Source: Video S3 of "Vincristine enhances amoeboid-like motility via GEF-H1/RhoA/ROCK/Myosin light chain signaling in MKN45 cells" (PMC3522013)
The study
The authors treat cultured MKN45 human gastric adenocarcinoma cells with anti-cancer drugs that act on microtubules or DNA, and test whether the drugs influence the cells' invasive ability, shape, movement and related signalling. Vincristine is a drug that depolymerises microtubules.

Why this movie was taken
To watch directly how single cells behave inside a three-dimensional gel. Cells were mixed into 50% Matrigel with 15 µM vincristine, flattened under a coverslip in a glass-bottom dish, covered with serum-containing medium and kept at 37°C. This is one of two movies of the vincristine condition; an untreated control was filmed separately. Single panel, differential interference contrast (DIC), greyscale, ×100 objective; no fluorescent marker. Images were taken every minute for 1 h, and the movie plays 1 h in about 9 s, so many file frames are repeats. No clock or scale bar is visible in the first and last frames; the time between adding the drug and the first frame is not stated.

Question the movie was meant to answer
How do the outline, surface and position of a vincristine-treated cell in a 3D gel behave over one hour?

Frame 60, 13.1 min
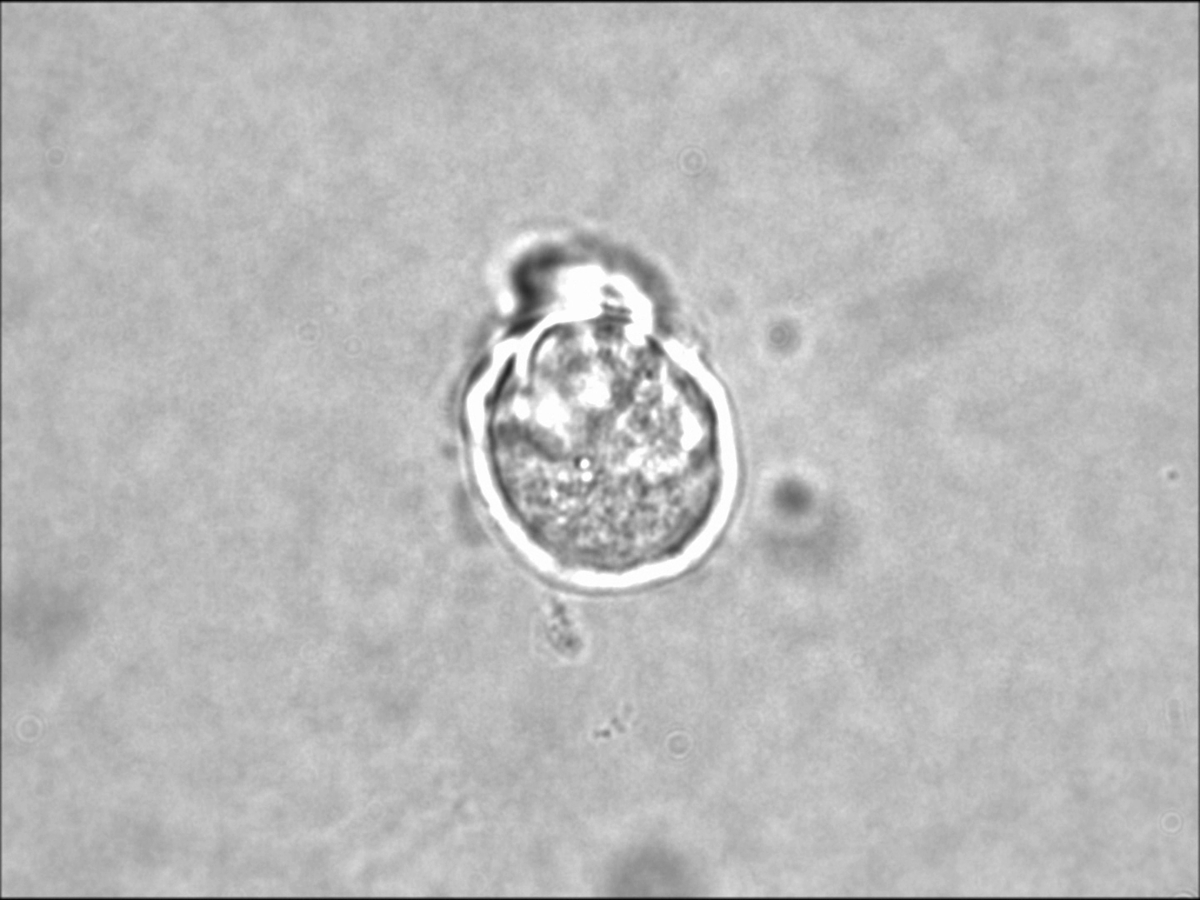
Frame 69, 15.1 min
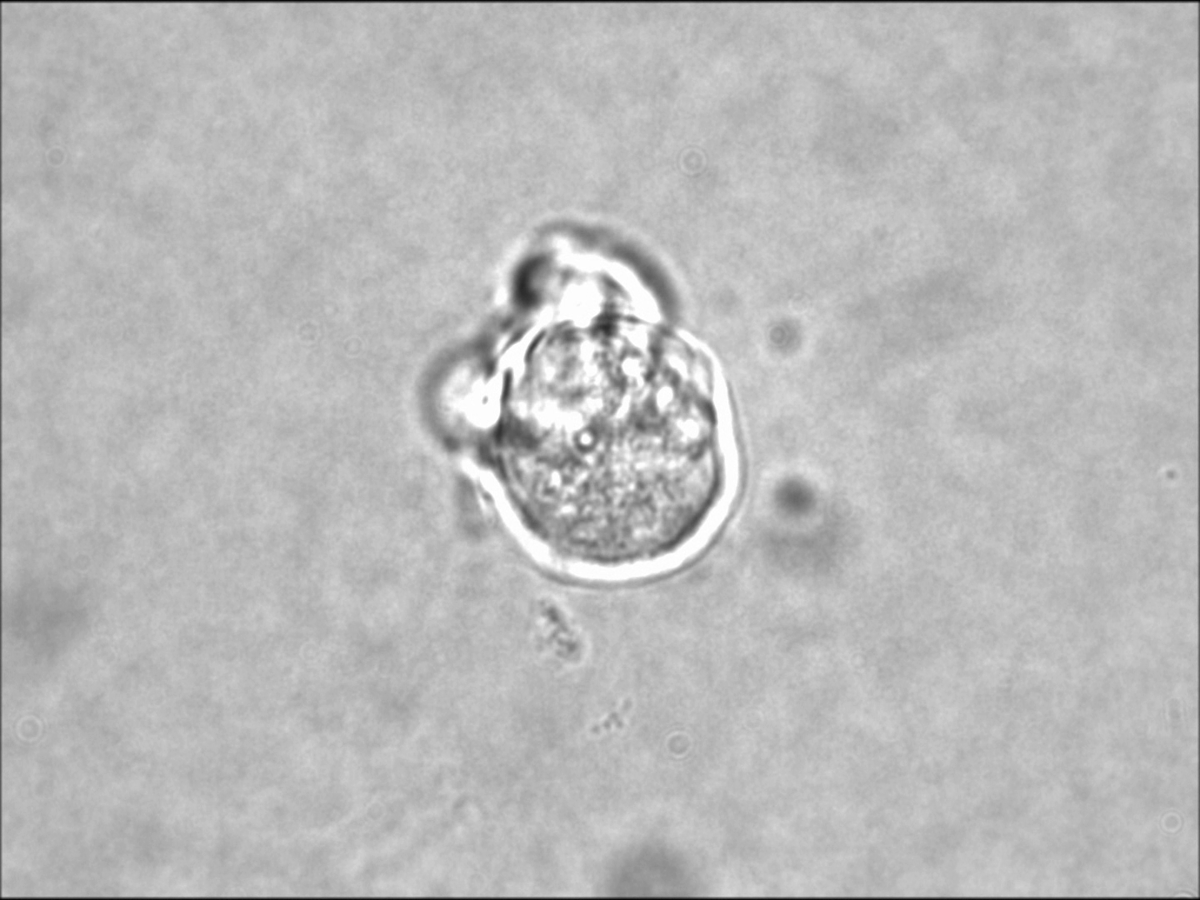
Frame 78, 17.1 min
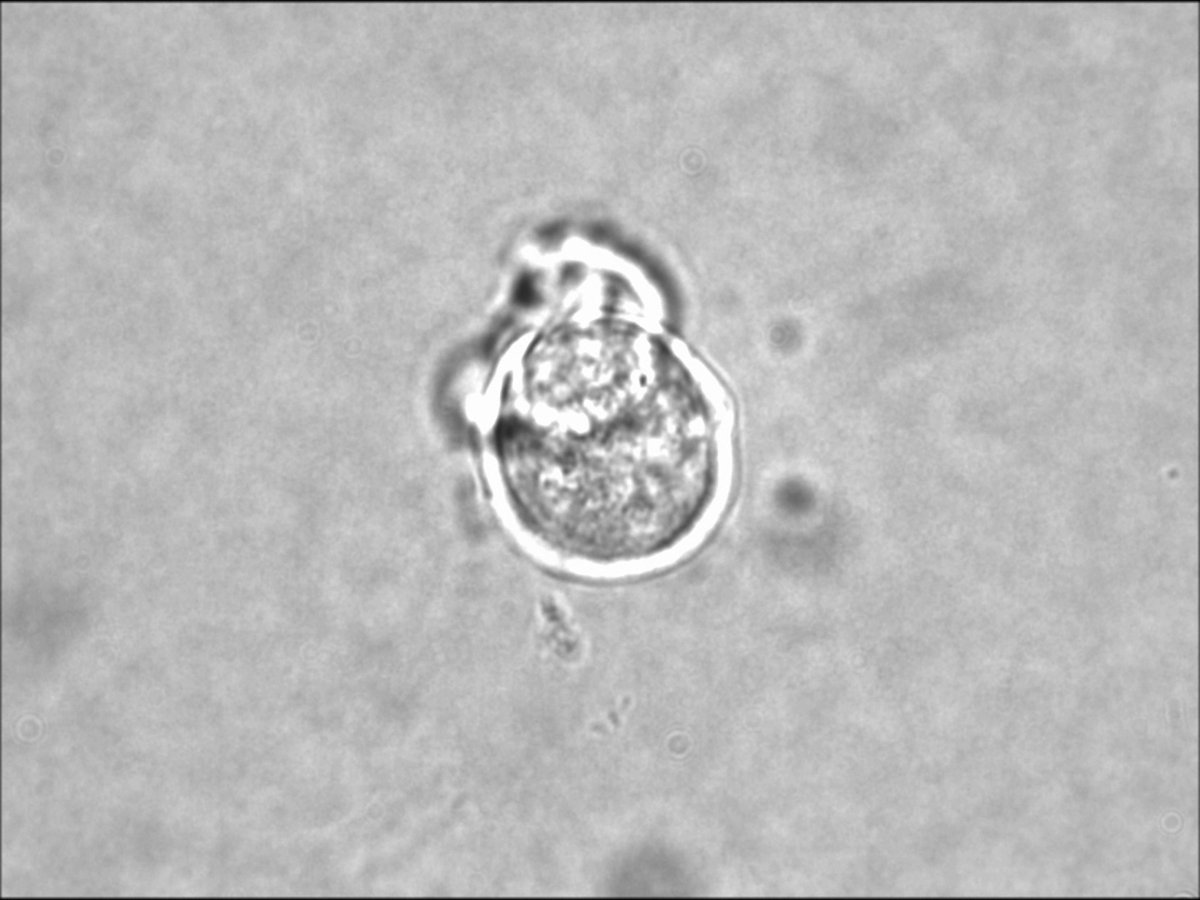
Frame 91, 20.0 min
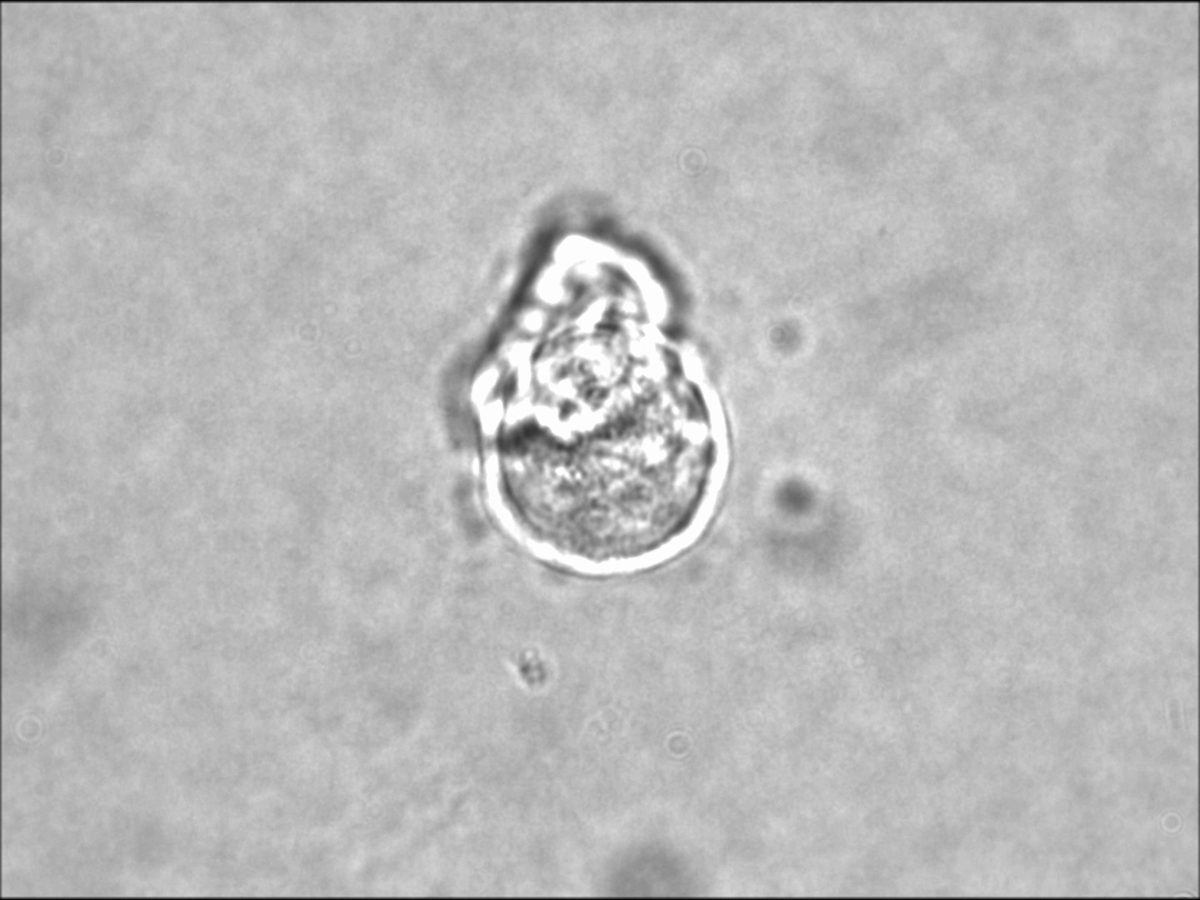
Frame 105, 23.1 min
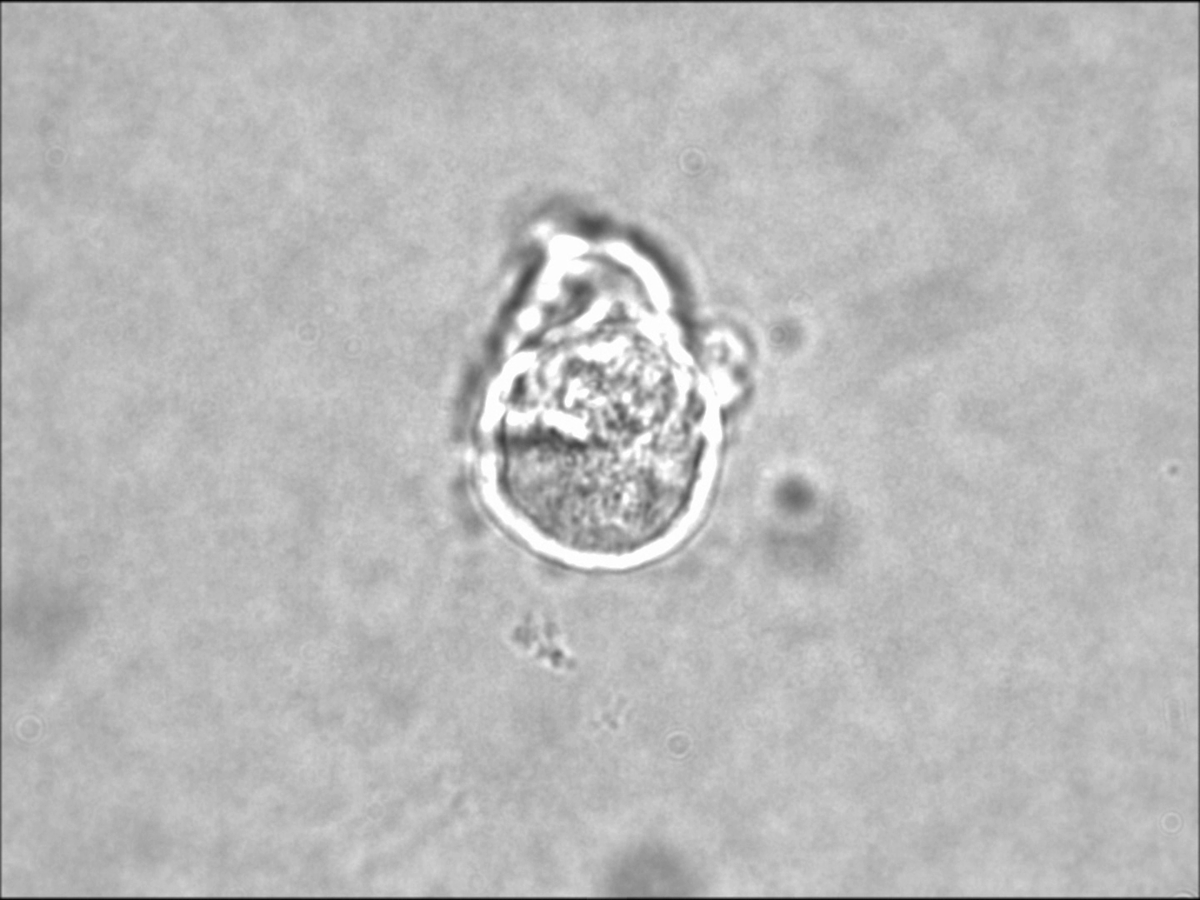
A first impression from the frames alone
The cell divides into two cytoplasmic domains, and the boundary between them sweeps one way toward the rounded end. Seen: from about 12-13 min a coarse, refractile domain at the lobed end is set against a finely granular domain at the rounded end. By 17-32 min the border is sharp, with a dark and bright band starting at a kink in the quieter flank. The fine domain shrinks to a pocket on the quieter-flank side of the rounded end by 34-42 min and is essentially gone by about 46 min. The earlier notes treat this only as granules spreading. Inference: the cell may be pouring its contents through a shallow cortical constriction into the lobed end. In other cells, losing microtubules can cause cortical ring contractions that shuttle cytoplasm back and forth; here one slow, one-way pass over about half an hour would be unusual. The fine domain could instead be the nucleus, or the border could be one part of the cell overlying another.

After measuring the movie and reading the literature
Apparent cytoplasmic border looks like overlapping cell parts
In one vincristine-treated stomach cancer cell, the line that seems to split the contents into coarse and fine halves is most likely the out-of-focus edge of a swelling lobe lying over the rest of the cell at a different height, though no depth images exist to prove it.

No z-stack, nuclear dye or actin marker exists for this movie, so height and cause are inferred. Everything concerns one cell.

The cell starts as a round body with an out-of-focus knot of blebs at one end. From about 12 min a lobe swells there and a line appears between bright, coarse contents on the lobe side and dull, fine contents in the rounded end. The contrast is real in 5 of 5 times measured at 13-34 min: 21-33% very bright pixels against 0.8-2.7%. The fine zone then narrows to a crescent and fades.

The sweep is not as described. At the left kink the dark band stays near y 440 for 23 min, in 3 of 3 columns, while the rounded rim retracts toward it. Mid-cell the line shifts 10-18 px, and only its right part swings clearly down, judged by eye. At 13-30 min granules in the rounded end move toward the line at 2-4 px/min while those in the coarse zone lag, reverse or slide sideways; after 30 min both move alike along the axis.

The optics favour overlap. In 5 of 5 times at 18-30 min the line's profile (-80 to -92, +53 to +65) matches the lobe's free edge against gel (-61 to -94, about +66), while the rounded end's flank, facing the same way, lacks that halo (-6 to -27). Two parts of one flank with different halos most simply lie at different heights. In 6 of 20 times the band continues outside the rounded rim, and in 9 of 12 times a second contour, apparently the rounded body's, shows through the lobe.

Some results go against this. The outside extension is not clear at 24-33 min, and a bleb lies there earlier. The band fades before the upper lobe's halo does. A fleck's changing contrast and a fading dark ball leave room for focus change. I therefore put overlap at about 70%.

What remains is ordinary for a blebbing cell: the body draws toward a growing lobe. The one other vincristine cell also begins with two lobes and a crease and ends as one ellipse, but does not repeat the vanishing fine zone; the one control shows no crease. Figure 2C, the only panel from these movies, shows S1 and S2 and not S3. The nearest opened paper reports a large bleb becoming a lobe that the body follows through a pore. A nucleus, two stacked cells or a true pour through a ring remain possible. No ring, neck or drug effect is shown.

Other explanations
A. True segregation with a one-way pour through a cortical constriction as the cause of the border (about 15%). For: fine granules converge on a fixed line at 13-30 min and the rim retracts, which it predicts as well as overlap does. Against: free-edge optical profile, unequal halos, extension outside the cell in 6 of 20 times. Granules were not tracked individually across the line.
B. Fine zone is the nucleus (about 7%). For: in S2 the nucleus is a smooth, granule-poor area. Against: the fine zone becomes a crescent indented by a convex coarse zone and vanishes. Needs a dye.
C. Two cells, one riding over another (about 5%). For: two closed contours at 16-22 min. Against: one rounded outline at the end.
D. Focus drift or compression alone (about 3%). For: fleck contrast and dark ball changed. Against: a static corner registers within 0.35 px (a second region gave one 10.8 px outlier at 24 min, likely a failed match), and the border persists for over 20 images.

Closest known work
Nearest opened: PMC6089916 (passages). An amoeboid HT1080 cell with active RhoA in collagen puts a large bleb through a pore; it becomes a stable pseudopodium and grows until the body proceeds, with the largest mass influx as the nucleus passes. Same: a bleb-like lobe grows and the body follows one way. Differs: visible pore, mass measured by phase imaging, no microtubule drug. Left as new here: nothing established; only a kink that stays fixed in the frame for about 23 min in 1 cell.
PMC3522013 (source, opened): same cells and drug, blebs and amoeboid-like motility, no border.
PMC4328143 (passages): stable-bleb cells modelled with a belt-like cortical constriction; no such internal border in the passages read.
PMC2705188 (passages): microtubule loss raises contractility; cites the cortical-oscillation papers (Pletjushkina 2001, Paluch 2005), which I could not open.
PMC4275901 (passages): slow irregular fluctuations in suspended fibroblasts; nocodazole made no significant difference to force fluctuations.
Nine searches listed no report of such a border.

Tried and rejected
Two segmentations failed on a black border line; the third includes halo and blebs and is clipped at the top, so its area fall (95,725 to 68,707 px) is not used. Fine-scale texture energy does not separate the domains. The first focus check used wrong coordinates (redone in 10). Right-border tracking was unstable. S2 texture was measured and not used: the upper ROI rose 9.1 to 13.4 and the lower went 3.9 to 8.8 to 4.5, but the cell moves through fixed ROIs and focus jumps between frames 190 and 204. An earlier wording that granules do not cross the line was dropped, because no granule was tracked across it.

